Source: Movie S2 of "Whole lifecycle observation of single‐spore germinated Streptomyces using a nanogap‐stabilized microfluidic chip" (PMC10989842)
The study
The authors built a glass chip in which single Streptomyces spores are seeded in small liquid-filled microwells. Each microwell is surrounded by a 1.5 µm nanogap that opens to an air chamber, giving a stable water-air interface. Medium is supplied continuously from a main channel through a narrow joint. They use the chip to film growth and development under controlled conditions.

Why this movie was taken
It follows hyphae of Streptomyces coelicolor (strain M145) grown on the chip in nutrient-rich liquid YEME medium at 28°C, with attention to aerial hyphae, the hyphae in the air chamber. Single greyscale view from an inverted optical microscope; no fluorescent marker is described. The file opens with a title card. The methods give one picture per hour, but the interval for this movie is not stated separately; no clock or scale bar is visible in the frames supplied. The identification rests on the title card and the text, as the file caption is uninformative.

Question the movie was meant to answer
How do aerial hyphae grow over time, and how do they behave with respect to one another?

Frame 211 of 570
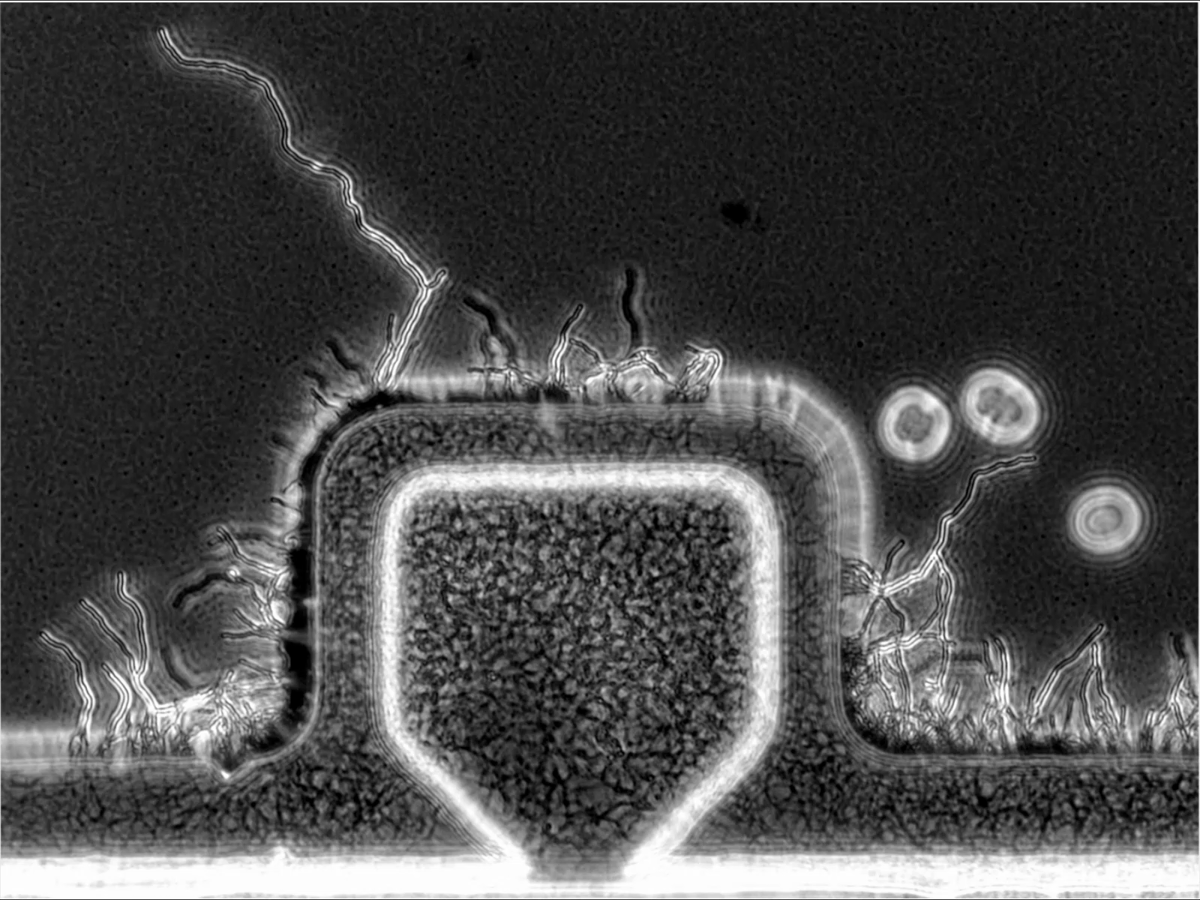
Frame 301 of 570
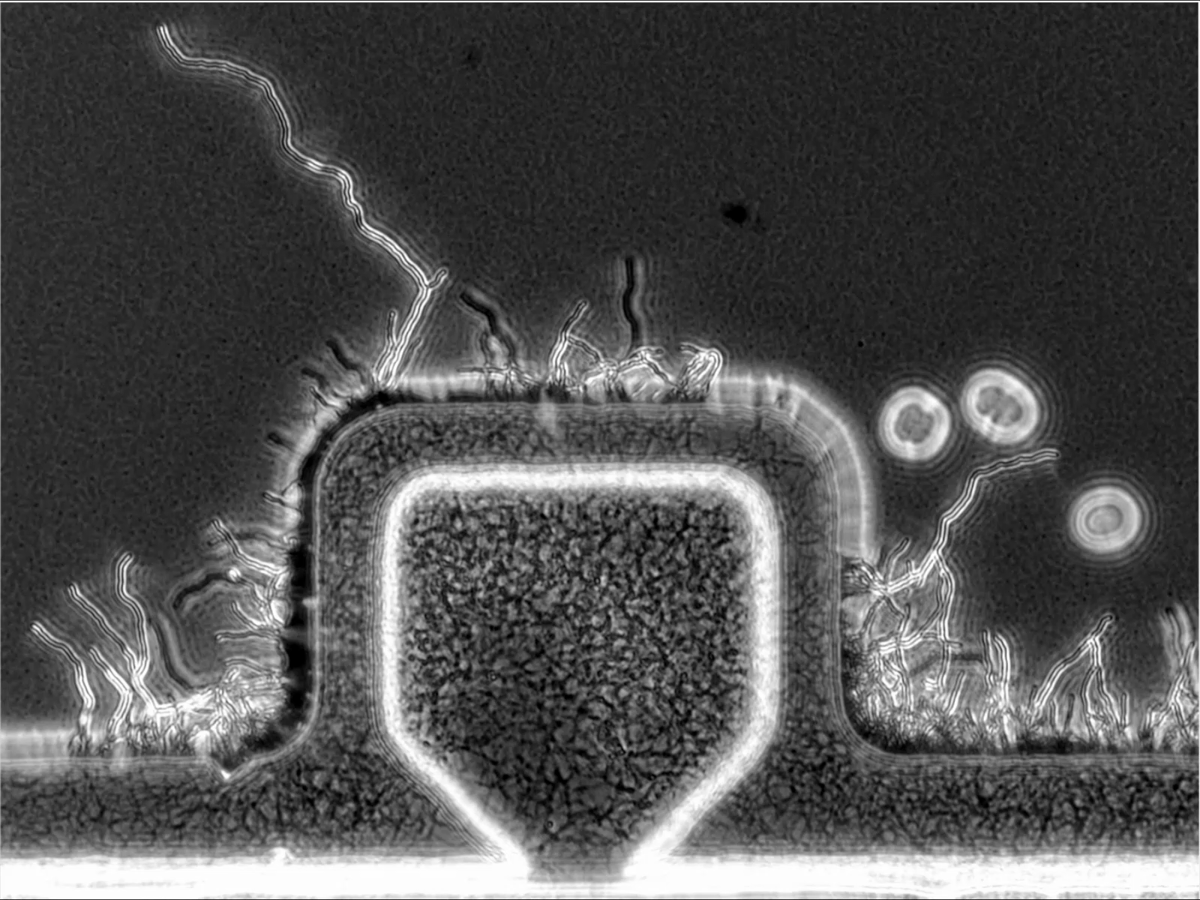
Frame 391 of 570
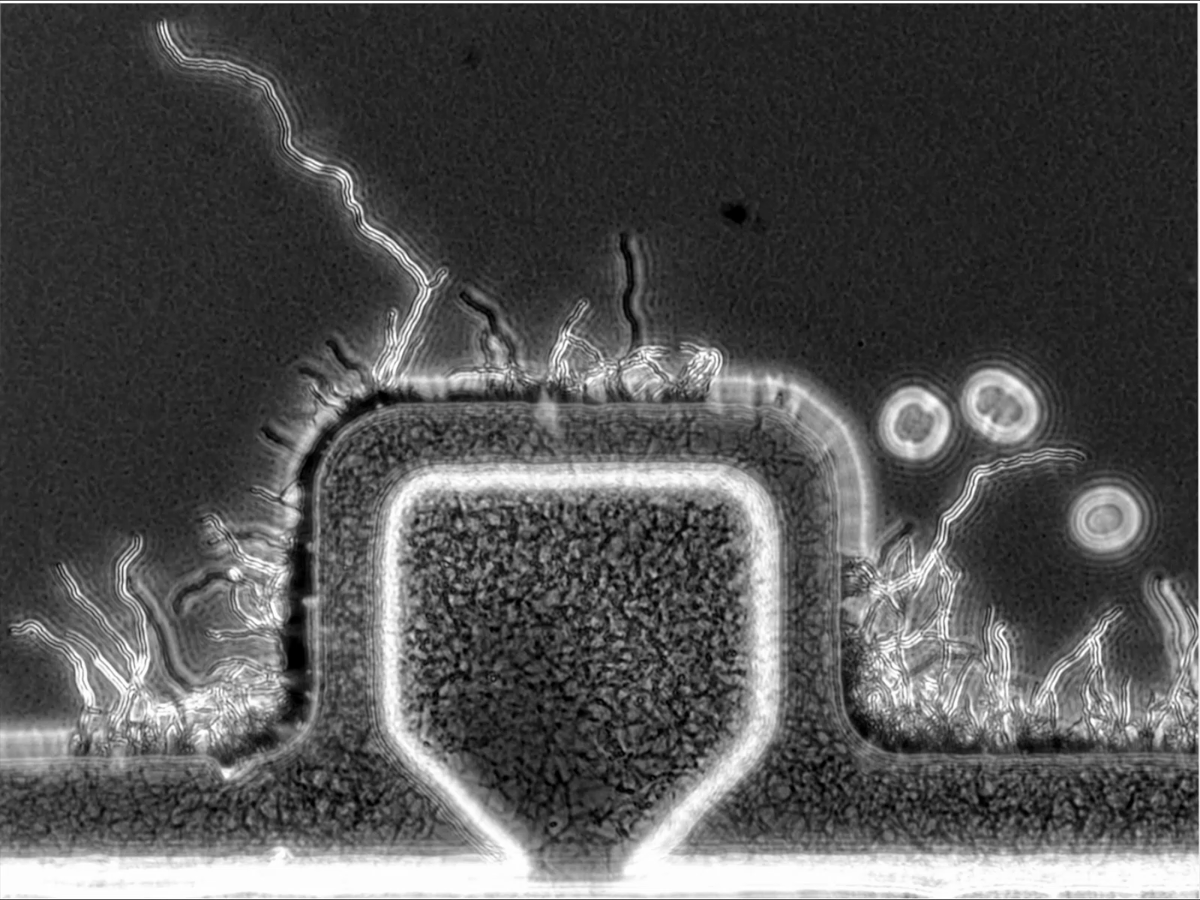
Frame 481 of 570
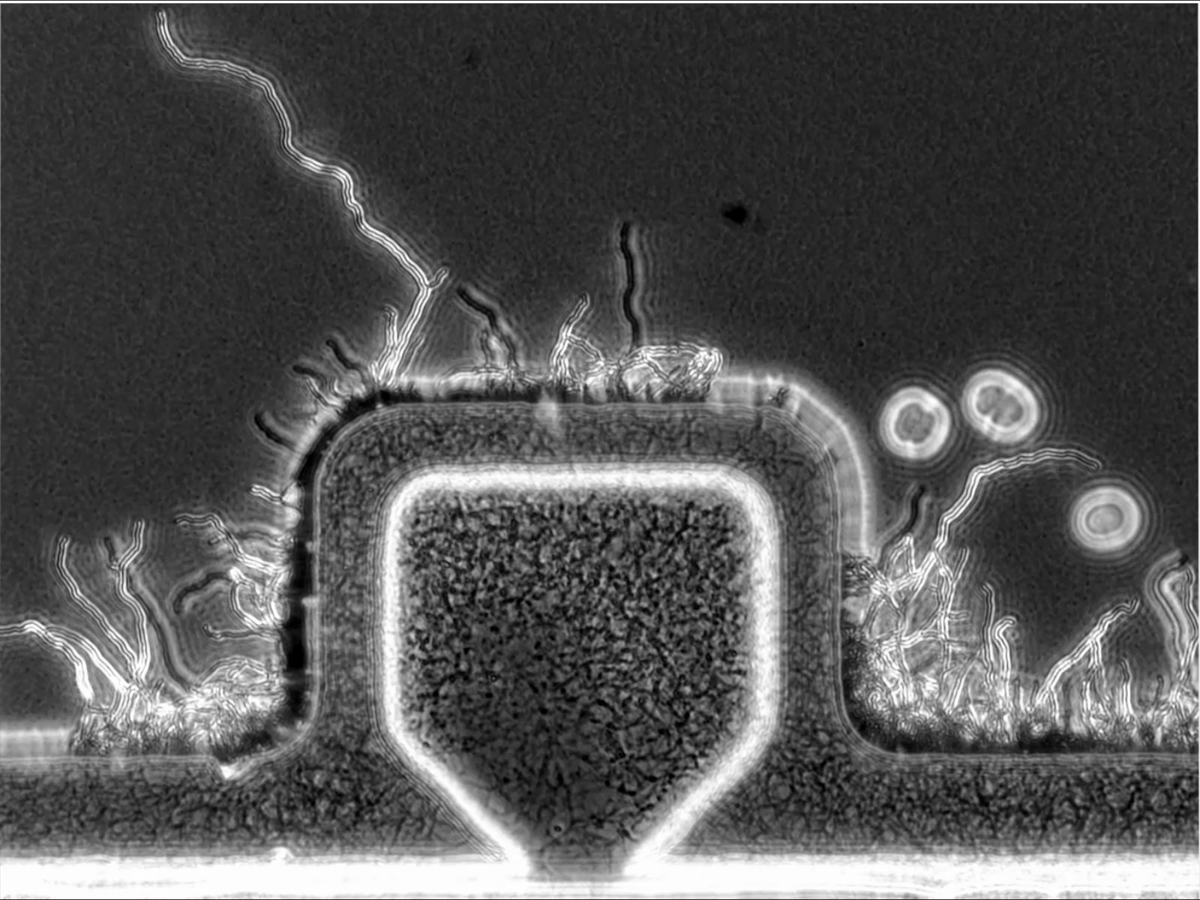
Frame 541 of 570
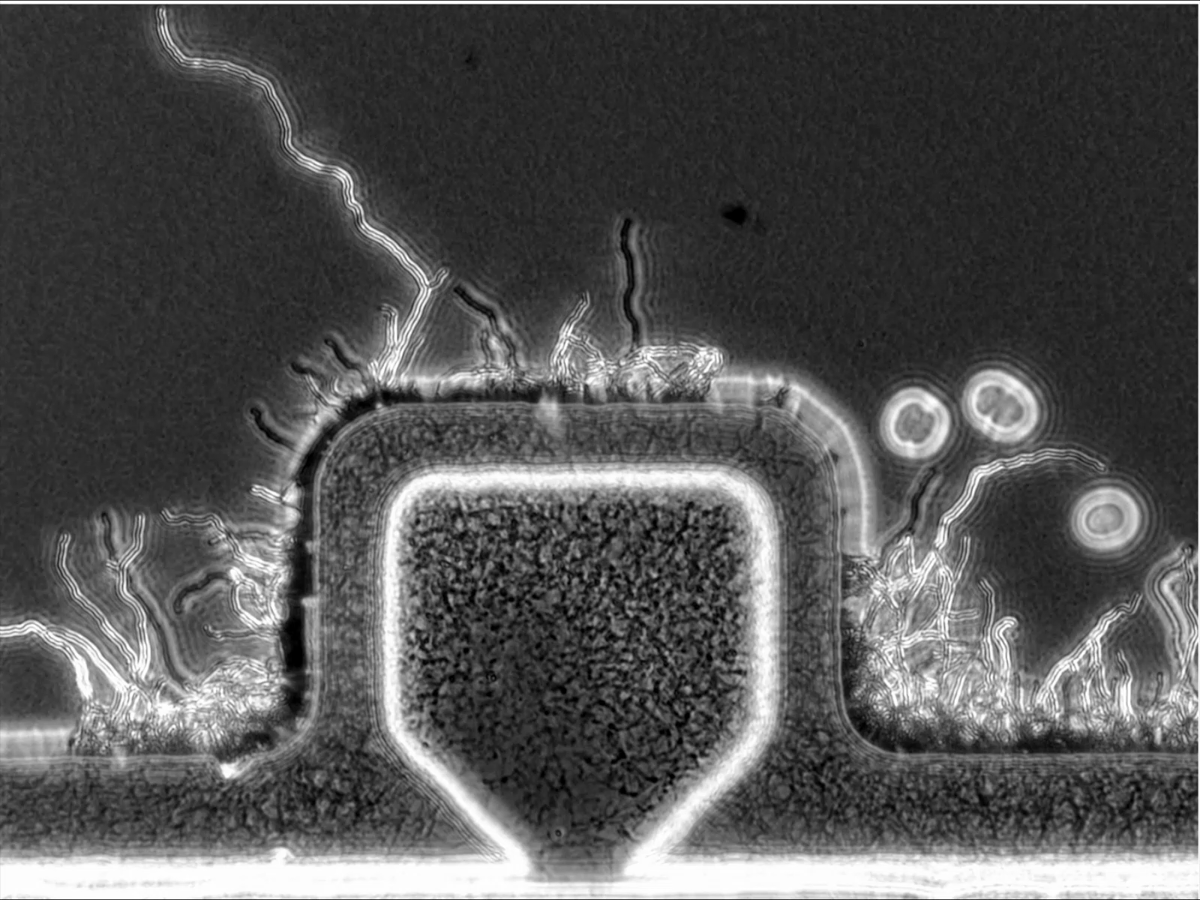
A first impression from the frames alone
Arriving aerial tips turn and follow a neighbour's shaft after contact. Seen: the upright pair reaches the oblique hypha's flank by 151 with no tip beyond, and a sharp-ended second strand then runs outward along that shaft at about 6 µm per picture. At the left corner an arriving tip is followed to contact by about 451, and a strand then runs along the neighbour to the field edge. Inference: contact can redirect a tip rather than stop it. If general, this would bundle aerial hyphae and give bridges between them without fusion. Capillary liquid between coats, adhesion of the hydrophobic coats or steric deflection could do it. The background frames meetings only as anastomosis.

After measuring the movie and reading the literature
Touching aerial hyphae may follow, not fuse
In films of a soil bacterium, a sharp edge ran along the touched filament after three meetings of air-growing filaments; no growing tip was seen to come out of those three edges, but a few other meetings show growth going on past the contact, so following is possible but not proven.

The test this finding most needs failed: in none of the three contacts that launch an edge (0 of 3) does a tip come out of that edge, and in none is a separate second strand resolved. Identity of the arriving tip and cytoplasmic fusion cannot be tested on single-plane, unmarked pictures.

What is seen is nevertheless real. The movie has 16 distinct pictures with negligible drift. At the right corner tips reach the flank of an oblique hypha by 151. From the next picture a sharp edge moves outward along the touched shaft, at first about 6.5 um per picture, near the free tip's early pace. At the left corner an edge runs to the field border after contact at 451. A third contact gives a slower edge. So the reader's event and rate hold.

The 'strand' does not. Across the edge the shaft keeps its two dark lines within half a pixel and only brightness changes. Brightening also creeps back toward the base. Edges with the same profile change climb shafts that no visible tip has touched, including two patches in mid-shaft on the long hypha. Later the right edge and the leader's tip are out of step. A liquid, height or adhesion change could look like this.

Three other meetings suggest growth past contact. A tip at its neighbour's flank at 91 is beyond it at 121, with a lasting gap. A blurred hypha reaches a shaft by about 391 and a tip leaves the far side at 451, by following or crossing. In Movie S1, in another medium, a tip touches the leader at 1171 and a loop stands beyond at 1201; twice there, a bead or edge is followed by a fork at the same point. Branching is not excluded. That shaft too kept two main dark lines, so an unwidened shaft does not rule out a follower, but its brightness gain was small, so it does not reproduce the Movie S2 edges.

By inference a tip growing pressed to its neighbour remains the likeliest single account (about 0.5), with a contact-triggered optical change close behind (about 0.35). No mechanism is tested and nothing is claimed beyond these meetings.

The paper shows the right contact in Figure 3D as fusion and is silent on what follows. Sticking of submerged Streptomyces hyphae is known, and contact-guided tips are known in fungi from abstracts. Focal stacks at minute intervals with a tip marker and a cytoplasmic dye would decide it.

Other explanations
(a) Optical change of the touched shaft without a second hypha (liquid film, adhesion to glass, change of height or thickness), sometimes set off by contact: about 0.35. For: unchanged dark-line positions, two-way spread, the same profile change on untouched shafts. Against: near tip speed in R and left; on the left the arriving hypha's own bright front was still about 50 px short of contact, so a film from its base had not visibly arrived.
(b) A branch of the contacted hypha growing along its parent: about 0.1. For: forks in Movie S1 could be branches. Against: timing just after contact is unexplained.
(c) True fusion (authors' reading) as sole account: about 0.05, and not excluded. For: junctions are stable; no tip passes beyond R, left or FR. Against: no shared cytoplasm shown; two shafts stay separate in the right pair. A front could also be a consequence of fusion, which these pictures cannot test.
(d) Crossing at another depth: plausible for the blurred hypha; unlikely for R, where the front tracks the shaft through bends for over 100 px.
(e) Drift or splice: excluded for a local moving edge.

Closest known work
Nearest opened: PMC10989842, the source, reports the same contacts as fusion; left as new is only what follows contact, namely the fronts and the few meetings where growth goes on. PMC5972031 (opened at keyword passages): exopolysaccharide-dependent aggregation and surface adhesion of submerged Streptomyces hyphae; same idea that hyphae stick, but in liquid pellets and without tip tracking. Seen only in search listings, not opened: PMC4371639 and PMC2728830 (contact-driven tip reorientation in fungi), PMC5314377 (rodlin coat), PMC5207766 (explorer hyphae). Eight searches plus a check listed no report of aerial tips following neighbours in Streptomyces; paywalled work was not searched.

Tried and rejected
Looked for the second strand as a lateral line: not resolved in R, FR or left shaft. Used untouched shafts as negative controls: they also carry fronts, mostly slower, so a front is not specific to contact. Compared with Movie S1 as a positive control: a fork emerges at an edge, but the brightness gain is small and a neighbouring fork lies within the sampling strip, so it is a weak control. Compared front with leader speed: similar early, not in step later. Tried to read the interval from Figure 3D: panels matched only by eye, so no hourly rate is claimed.

